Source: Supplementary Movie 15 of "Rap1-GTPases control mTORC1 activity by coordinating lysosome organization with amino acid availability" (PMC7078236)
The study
The authors use cultured mammalian cells to ask how the small GTPases Rap1A and Rap1B relate to lysosome organisation and mTORC1 signalling when amino acids are limited, and whether the actin cytoskeleton is involved.

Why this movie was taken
It is the live-imaging part of a test of the actin cytoskeleton during amino acid starvation. The single grey channel is F-actin, most likely labelled with LifeAct-EGFP (brighter means more labelled F-actin). The cell is probably U2OS without Rap1 depletion; the movie's own description was not available, so label, cell line and any control transfection are inferred. Imaging was on a Nikon Eclipse Ti microscope with a 60x oil objective, at 37 °C. One panel. The printed clock runs from 10 to 190 min, about one frame per minute, and probably counts time in amino acid-free medium. The white bar at lower right of the first frame is probably the scale bar; its length is not known.

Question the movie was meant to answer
Does the amount or arrangement of F-actin change over hours of amino acid starvation, and if so where in the cell and when?

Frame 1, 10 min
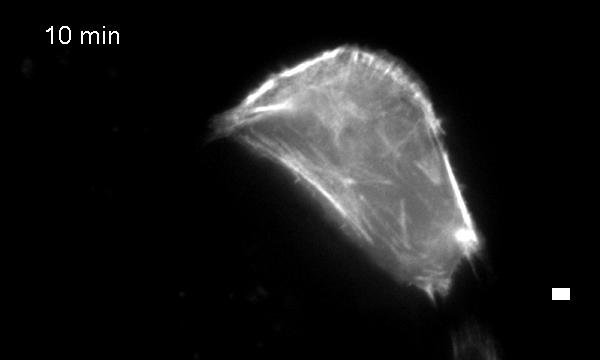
This adherent cell, probably U2OS, is held in shape by F-actin that it continuously assembles and dismantles. In cells of this type, Arp2/3 and formins build filaments at protruding edges, while myosin II pulls on bundled filaments anchored at focal adhesions, and cofilin recycles old filaments. The label, most likely LifeAct, reports where filaments are concentrated, over a haze of unbundled and out-of-focus signal.

At 10 min, probably early in starvation, the cell is well spread and looks polarised. Its broad convex margin carries a dense actin rim crossed by short radial ribs, as expected of an edge that is protruding or ruffling, though one frame cannot show movement. Long bundles run along both flanks, probably contractile stress fibres strung between adhesions at the corners, where one intense actin focus sits. Thin spikes at the narrow end could be retraction fibres or filopodia. The interior holds only a few fine, scattered fibres, so most bundled actin is peripheral.

Amino acid loss lowers mTORC1 activity, and in other work lysosomes then gather near the nucleus; the actin network could influence that positioning. The test here is whether starvation changes F-actin amount or layout. Neither lysosomes nor mTORC1 activity is visible, and this frame is the baseline.

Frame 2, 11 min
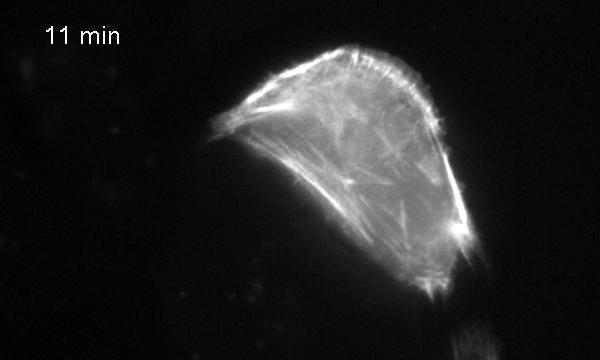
The cell is starting to pull in one trailing corner while the rest of its actin layout holds. The intense F-actin focus there has moved a short way inward and toward the broad margin. The flank bundle ending at it has shortened from that end, while its other end stayed put, and the neighbouring spiky tip has not shifted, so this is a local retraction and not drift of the whole cell.

Myosin II tension along the bundle, pulling against a weakening or sliding adhesion, would explain this, though neither is labelled. Thin strands now trail from the corner, which supports reading them as retraction fibres still stuck to the substrate; the faintest may show only because the background is lifted in this frame.

The ribbed rim, opposite flank bundles and interior fibres are essentially unchanged, with no clear advance of the broad margin. One minute of corner retraction is ordinary motile behaviour and cannot yet be tied to starvation.

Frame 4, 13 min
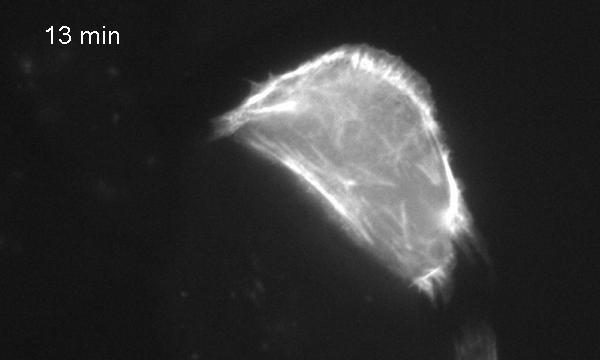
The cell keeps withdrawing its trailing corner, and the flank bundle is now bending as its end is drawn in. The F-actin focus has moved further inward and become broader, and the lower part of the once straight bundle curves toward it. A taut cable held only at its ends should stay straight, so the outward bow suggests either side attachments still holding the bundle or partial loss of tension as its end anchorage gives way. Actin-containing strands still reach outside the corner, consistent with membrane left attached while the cortex withdraws.

At the broad margin, the faint ribbed fringe outside the dense rim has widened modestly, probably through new protrusion or ruffling; the raised background exaggerates its faintest part. Small spikes have also appeared along the neighbouring upper flank. The opposite flank bundles and interior fibres hold their layout, so remodelling remains peripheral and local, with no whole-cell actin response to starvation evident yet.

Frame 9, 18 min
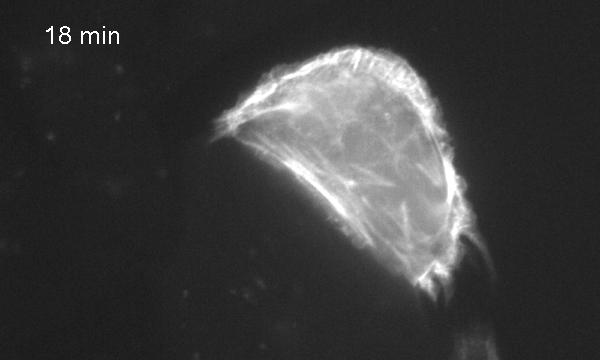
The cell has largely stopped withdrawing its trailing corner and now ruffles there instead. Over the first few minutes the compact F-actin focus breaks up, and irregular folds of actin spread along the edge where it sat. Probably the contractile bundle end came apart once its adhesion yielded, and lower tension let branched, Arp2/3-type assembly take over, though neither tension nor Arp2/3 is labelled. The trailing strands have gathered into a slender curved fibre whose far tip stays put, supporting a retraction fibre still stuck to the substrate.

Ruffling is also more widespread: the faint fringe of the broad margin has filled with F-actin, with little net advance, and small folds now line both flanks, even outside the long stress-fibre bundle. This exceeds the slight background rise.

The main stress fibres and interior fibres persist, so the cell is gaining dynamic cortical actin without dismantling its bundles. Starvation could contribute, but recovery from the retraction or from a medium change could too.

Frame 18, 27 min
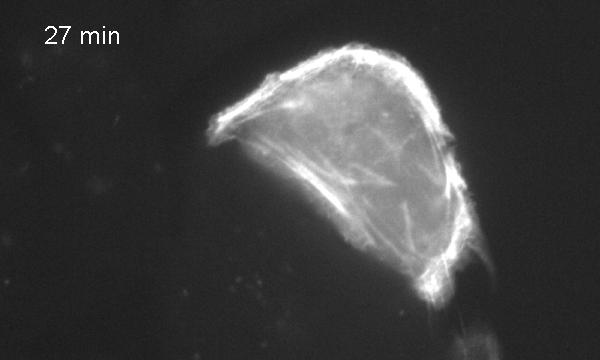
The cell is consolidating its peripheral F-actin, replacing ribs and ragged ruffles with a denser, smoother cortical band while its outline barely moves. Along the broad margin the radial ribs fade over the first several minutes into a continuous bright belt. Myosin II compacting the ribbed network into arcs parallel to the edge could produce this, as could ruffles folding back and thickening the margin. The brightest parts look close to saturated, so the rise in local F-actin cannot be measured.

Both ends become blunter. The narrow tip rounds up by about 22 min, and the short bundle running inward from it dims. At the other end, folds extend from the retracted corner to the spiky tip beside it, and by 26–27 min that neighbouring tip, not the retracted corner, has become a rounded, actin-rich lobe. The lobe could be a thick ruffle or bulging cortex. The curved retraction fibre still holds its far tip beyond the corner that gave way.

The long stress fibres of the opposite flank and most interior fibres persist, so this is rearrangement at the edge rather than wholesale disassembly. Its timing is compatible with a starvation response, but without a fed control that link remains a guess.

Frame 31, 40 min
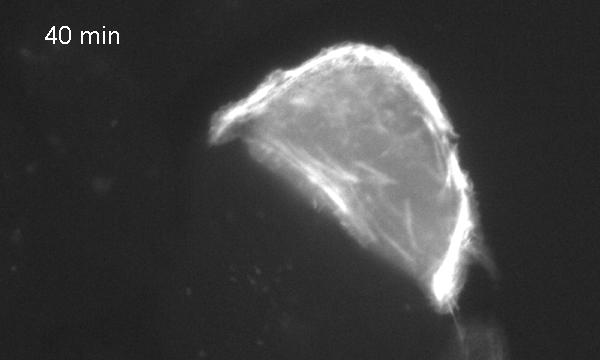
The cell is building a thick F-actin cable that gives the retracted flank a new edge, so the corner retraction was followed by repair, not collapse. Between 27 and about 34 min, the patchy folds and rounded lobe condense into one dense band; after that it changes little. The cable does not restore the old bundle. It joins the shortened upper end of that bundle to the neighbouring corner, which tapers and becomes the lower end of the flank, while the corner that gave way is bypassed. The most likely process is that myosin II and crosslinkers compacted loose ruffle actin into a contractile bundle, with new filament assembly possibly adding to it. The straightening fits tension between anchored ends, though adhesions are not labelled and a folded, thickened edge could look similar.

The lower corner also edges slightly outward, and a thin strand links it to a neighbouring actin-containing structure, possibly another cell; whether that strand pulls is unknown. The bundle running inward from the narrow tip shrinks to a remnant, but the broad margin, opposite flank bundles and other interior fibres largely persist. F-actin is therefore still being concentrated at the periphery, without general loss during this probable starvation, although saturation prevents measuring the gain.

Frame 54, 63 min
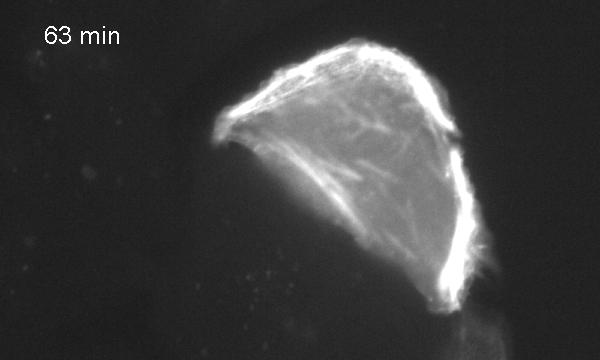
The cell is shifting further toward peripheral F-actin bundles and is losing some of its finest interior fibres near the lower corner. The new flank cable thickens gradually, while the upright fibre near that corner dims by roughly a third to a half over about 20 min and thin strands beside it vanish; one oblique fibre close by holds. The short bundles lying inside the cable's upper end shrink to a remnant. The lost fibres could be disassembling, merging into the cable or leaving focus; cofilin turnover and myosin-driven bundling are plausible but unlabelled.

The cable and broad rim now end at a clear notch, so they are probably separate bundles meeting at a shared adhesion. On the concave flank opposite, F-actin condenses into a smoother arc that reaches closer to the narrow tip, where the rim resolves into parallel bundles.

The strand toward the neighbouring structure is no longer clear by about 45 min, but that structure itself creeps closer and by about 63 min lies almost against the lower corner, which blunts without collapsing. A few branched fibres sharpen in the upper interior, which argues against uniform interior loss. Redistribution fits starvation, but a fed control is still needed.

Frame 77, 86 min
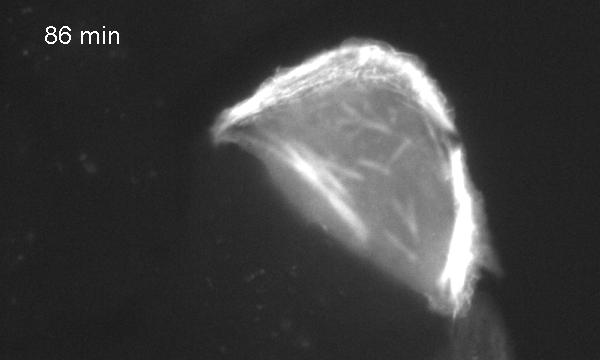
The cell is now spreading along its concave flank while it builds bundled F-actin inside. From about 65–70 min an actin-poor sheet advances beyond the concave-flank stress fibre, nearly doubling the strip of cell outside it, while the fibre stays in place and condenses into straighter strands. The margin is probably protruding past an anchored bundle, since a sliding bundle would have moved with it.

In the interior, an oblique bundle appears by about 67–74 min and sharpens until it meets an older short fibre at an angle. Nearer the lower corner, the dimmed upright fibre strengthens again and a short arm joins it in a V by about 78–82 min. Ends that meet and stay put suggest shared adhesions or actin nodes, though neither is labelled. Better focus may help, but the staggered appearance argues against it as the sole cause.

Along the broad margin, parallel arcs drift inward from the rim and widen it, as in other U2OS cells, where arcs assemble from short bundles made at the leading edge (PMC3718327). Fine strands still run inside the notch, and the neighbouring structure now overlaps the lower corner. During probable starvation the cell is therefore enlarging, not merely holding its shape.

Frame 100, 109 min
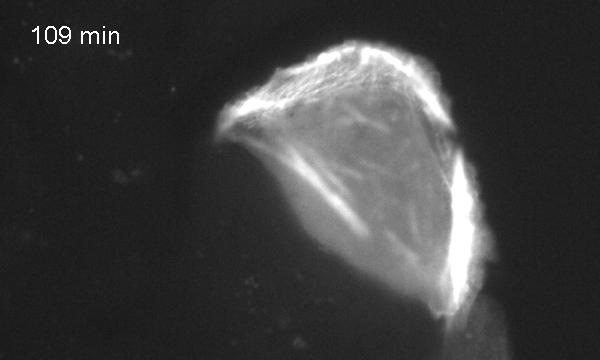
The cell is taking apart its newest interior bundles, so part of the gain described at 86 min was transient. The oblique bundle fades from about 94 min and is nearly gone by 109 min, and the short arm of the V disappears. The older fibres outlast them: the short fibre drops to about half its contrast, the upright fibre dims only slightly and the oblique fibre near the lower corner holds, which argues against focus loss alone. Weakening anchorage or tension, with filament severing by cofilin, could explain the selective loss; none is labelled.

Toward the narrow tip, the broad belt loosens into a thin dense edge backed by a wavy mesh of fine filaments, and strands in it keep drifting inward, suggesting less compaction or renewed cortical assembly. By contrast, the repaired flank cable stays dense and becomes more spindle-shaped, and straight strands now run more clearly across the notch, probably carrying tension between the two bundles.

Outside the concave-flank stress fibre, the actin-poor sheet keeps advancing, widening by roughly another third while the fibre itself does not move. Starvation therefore accompanies spreading and continued local turnover, not steady F-actin accumulation or collapse.

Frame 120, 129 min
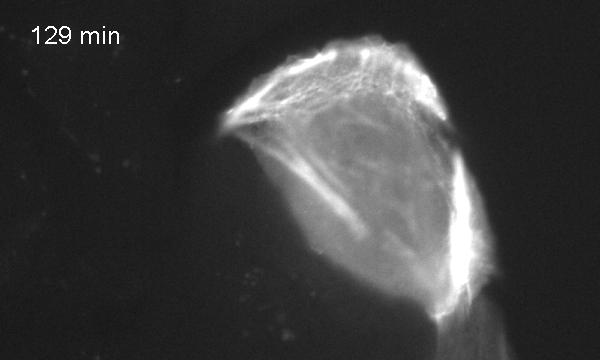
The cell is opening its compact rim into a deeper cortical network, extending the loosening seen earlier near the narrow tip around most of the broad margin. From about 116 min the dense belt beside the notch breaks into short ribs and patches, and a fine mesh spreads inward behind it until it borders the interior as a nearly continuous arc. Strands within the mesh move steadily inward while the outer edge holds or advances a little, so the mesh deepens by retrograde flow of cortical actin. Assembly at the edge probably feeds the flow and myosin II may pull it, although neither is labelled. A faint ruffled fringe also grows at the crest. Nearer the narrow tip, the outermost actin instead straightens into a thin edge cable, so bundling continues locally.

The strands crossing the notch turn wavy by about 119–124 min, and the rim end later draws back slightly. This suggests they have slackened, weakening my earlier idea of a tension link. The upper interior fibre bends into an arc and then dims, while the repaired cable and concave-flank stress fibre persist. The sheet outside that stress fibre still advances, more slowly. Starvation still accompanies redistribution and spreading, without overall F-actin loss.

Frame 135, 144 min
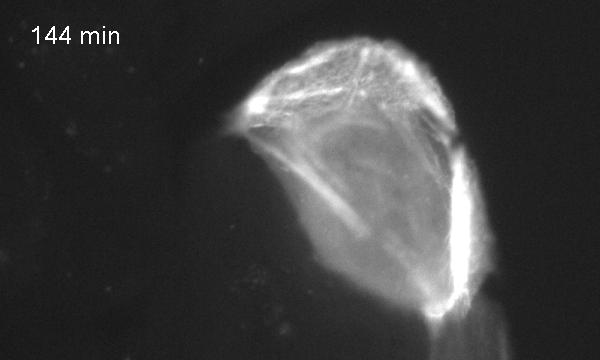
The cell is starting to pull in its narrow tip, and behind it the loose cortical mesh is condensing back into bundles. From about 134–136 min the dense actin at the tip withdraws, and by 142–144 min it has gathered into a compact focus, leaving a faint actin-containing tail outside. That resembles the trailing-corner retraction at the start: probably myosin II pulling on a yielding adhesion while some membrane stays attached, though neither is labelled.

Over the same last minutes, wavy filaments behind the rim draw together into a straight bundle running inward from near that focus, and a radial fibre sharpens from the crest. Local contraction of the flowing mesh could produce both.

Rim actin also extends back toward the repaired cable, narrowing the notch. The cable and main concave-flank stress fibre persist, although the latter's parallel companion dims, the oblique fibre near the lower corner fades and actin gathers at that corner instead. Beyond the stress fibre the actin-poor sheet creeps out to its widest yet, about three times its width at 63 min. Two hours or more into probable starvation, the cell contracts at one end while its concave flank remains extended, without overall F-actin collapse.

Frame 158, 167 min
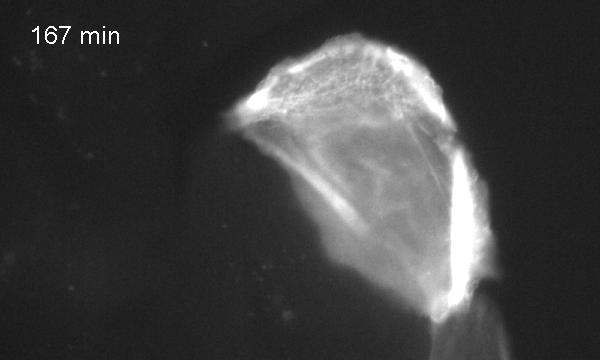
The cell carries its newest bundles inward and then disperses them, so the condensation described at 144 min does not last. The straight bundle running in from the narrow tip shifts away from the edge by about a quarter of the combined depth of rim and mesh, thins from about 152 min as it reaches the mesh's inner border, and is lost there by 163 min. The radial fibre fades too. Retrograde flow followed by disassembly where cortical actin ends fits this; falling local tension could contribute, though nothing labelled reports it. The tip retraction I described as starting has stalled: its actin focus and faint tail hold their place.

Elsewhere bundling continues. Wavy strands inside the notch give way to one fine straight fibre reaching the repaired cable by about 152–159 min, which then weakens, so any tension link there is brief. The cable itself broadens, and its outer fringe extends a pointed lower corner. Faint branched fibres appear mid-cell from about 159 min, possibly dorsal cortical actin coming into focus.

The concave margin, which had been spreading, now reverses and draws back toward its persistent stress fibre, whose continuation toward the lower corner dims. Late in probable starvation, cortical actin still turns over locally, without general F-actin loss.

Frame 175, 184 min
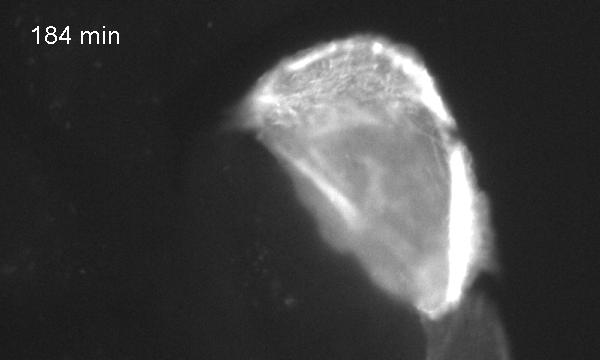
The cell resumes withdrawing its narrow tip, so the stall I described at 167 min was only a pause. The F-actin focus there creeps inward from about 176 min, then shrinks and disperses between 181 and 184 min, leaving a longer faint tail outside. Myosin II pulling on a weakening adhesion still fits, and the focus breaking up resembles the early corner retraction, though neither is labelled.

Behind the rim, the mesh becomes coarser and patchier, with small curled clumps near the tip, and a soft arc builds along its inner border, probably actin carried inward and bundled. Thin ruffles and brief spikes come and go along the broad margin, which ends smoother, with denser rim segments.

The mid-cell branched fibres sharpen and persist, supporting real assembly, although they stay soft and may be dorsal. The fibre crossing the notch is lost, and the concave margin draws in slightly. The repaired cable and flank stress fibre endure: three hours into probable starvation, F-actin is still redistributed locally, not lost.

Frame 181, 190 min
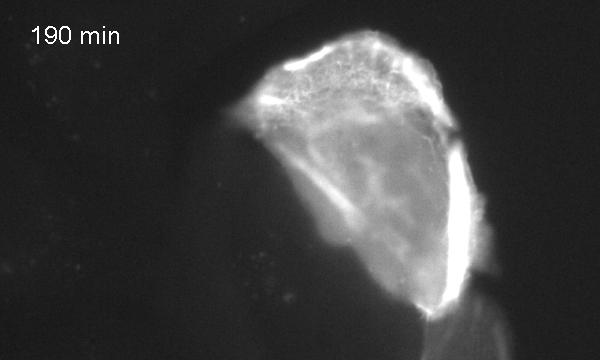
The cell ends the movie still remodelling its edge, with the narrow tip holding rather than retracting further. F-actin gathers there again into a compact focus by 190 min while the faint tail keeps its place, so the dispersal I described at 184 min was brief and did not mark final release of the tip.

Beside the notch, a thin ruffled fringe grows outside the dense rim from about 186 min, and the crest bulges slightly. Local branched assembly probably drives this, though Arp2/3 is unlabelled. Behind the rim, the wavy, roughly aligned strands become a more net-like mesh, and inside the notch fine strands form a short, kinked fibre by 187–188 min.

The repaired cable, concave-flank stress fibre and soft mid-cell branches persist. Across three hours of probable starvation, F-actin is repeatedly redistributed, mostly at the periphery, without general loss. Saturation hides any change in total amount, and one cell without a fed control cannot tie this turnover to amino acid loss.

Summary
The cell stays attached by turning F-actin over between contractile bundles, ruffles and fine cortical mesh. Myosin II, Arp2/3 and cofilin are the likely drivers, but none is labelled. At 10 min, peripheral bundles and a ribbed rim surround a sparse interior. From 11 to 13 min the trailing corner retracts, and by 18 min ruffles replace its compact focus. By 27–40 min the rim has compacted and a thick cable gives the flank a new edge, ending at the neighbouring lower corner; it thickens further and lasts to the end. Short interior bundles sharpen at about 67–86 min, and the newest fade by 109 min. From about 65 to 145 min a sheet spreads beyond the concave-flank stress fibre, then partly withdraws: projected area rises by about a quarter from the start to 124 min, then falls back by part of that. Meanwhile arcs drift inward from the broad rim, which opens into a mesh (109–129 min); a bundle condenses in it by 144 min, is carried inward and disperses by 163 min. The narrow tip draws in at about 134–144 min, pauses, withdraws slightly again and holds at 190 min.

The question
The movie answers this partly. F-actin arrangement clearly changes, mostly at the periphery. Between 10 and 18 min ruffling spreads; by 86 min actin is concentrated in a dense rim and flank cable; by 144 and 190 min the cable remains, while a cortical mesh lies behind the broad margin. Interior bundles come and go, ending fewer and softer. The summed signal of the cell does not fall, but saturation, out-of-focus haze and a background that rises over the first ten minutes or so prevent measuring total F-actin. One cell, with no fed control and no frames before 10 min, cannot show that starvation causes these changes.

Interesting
1. The flank cable outlasts most other structures, from about 34 to 190 min. It could be a stably anchored, high-tension bundle. I am confident it persists, but not that it bears tension. Laser cutting with labelled myosin II and paxillin would test this.

2. Actin behind the broad margin flows inward, and bundles form and dissolve within it in tens of minutes. I am confident of the inward movement, unsure what drives it: edge assembly, myosin II pulling, or weaker coupling to adhesions. Speckle imaging with ROCK or Arp2/3 inhibition in fed and starved cells would separate these.

3. A neighbouring actin-containing structure, separate from the lower corner at 10 min, reaches it at about 63 min and overlaps it by 86 min, around when the concave flank starts to spread. If it is another cell, contact might help anchor the corner or alter spreading. The approach is visible, but adhesion and any causal link are guesses, and the cable began forming earlier. A membrane label with cadherin imaging, and comparison with isolated cells, would test it.

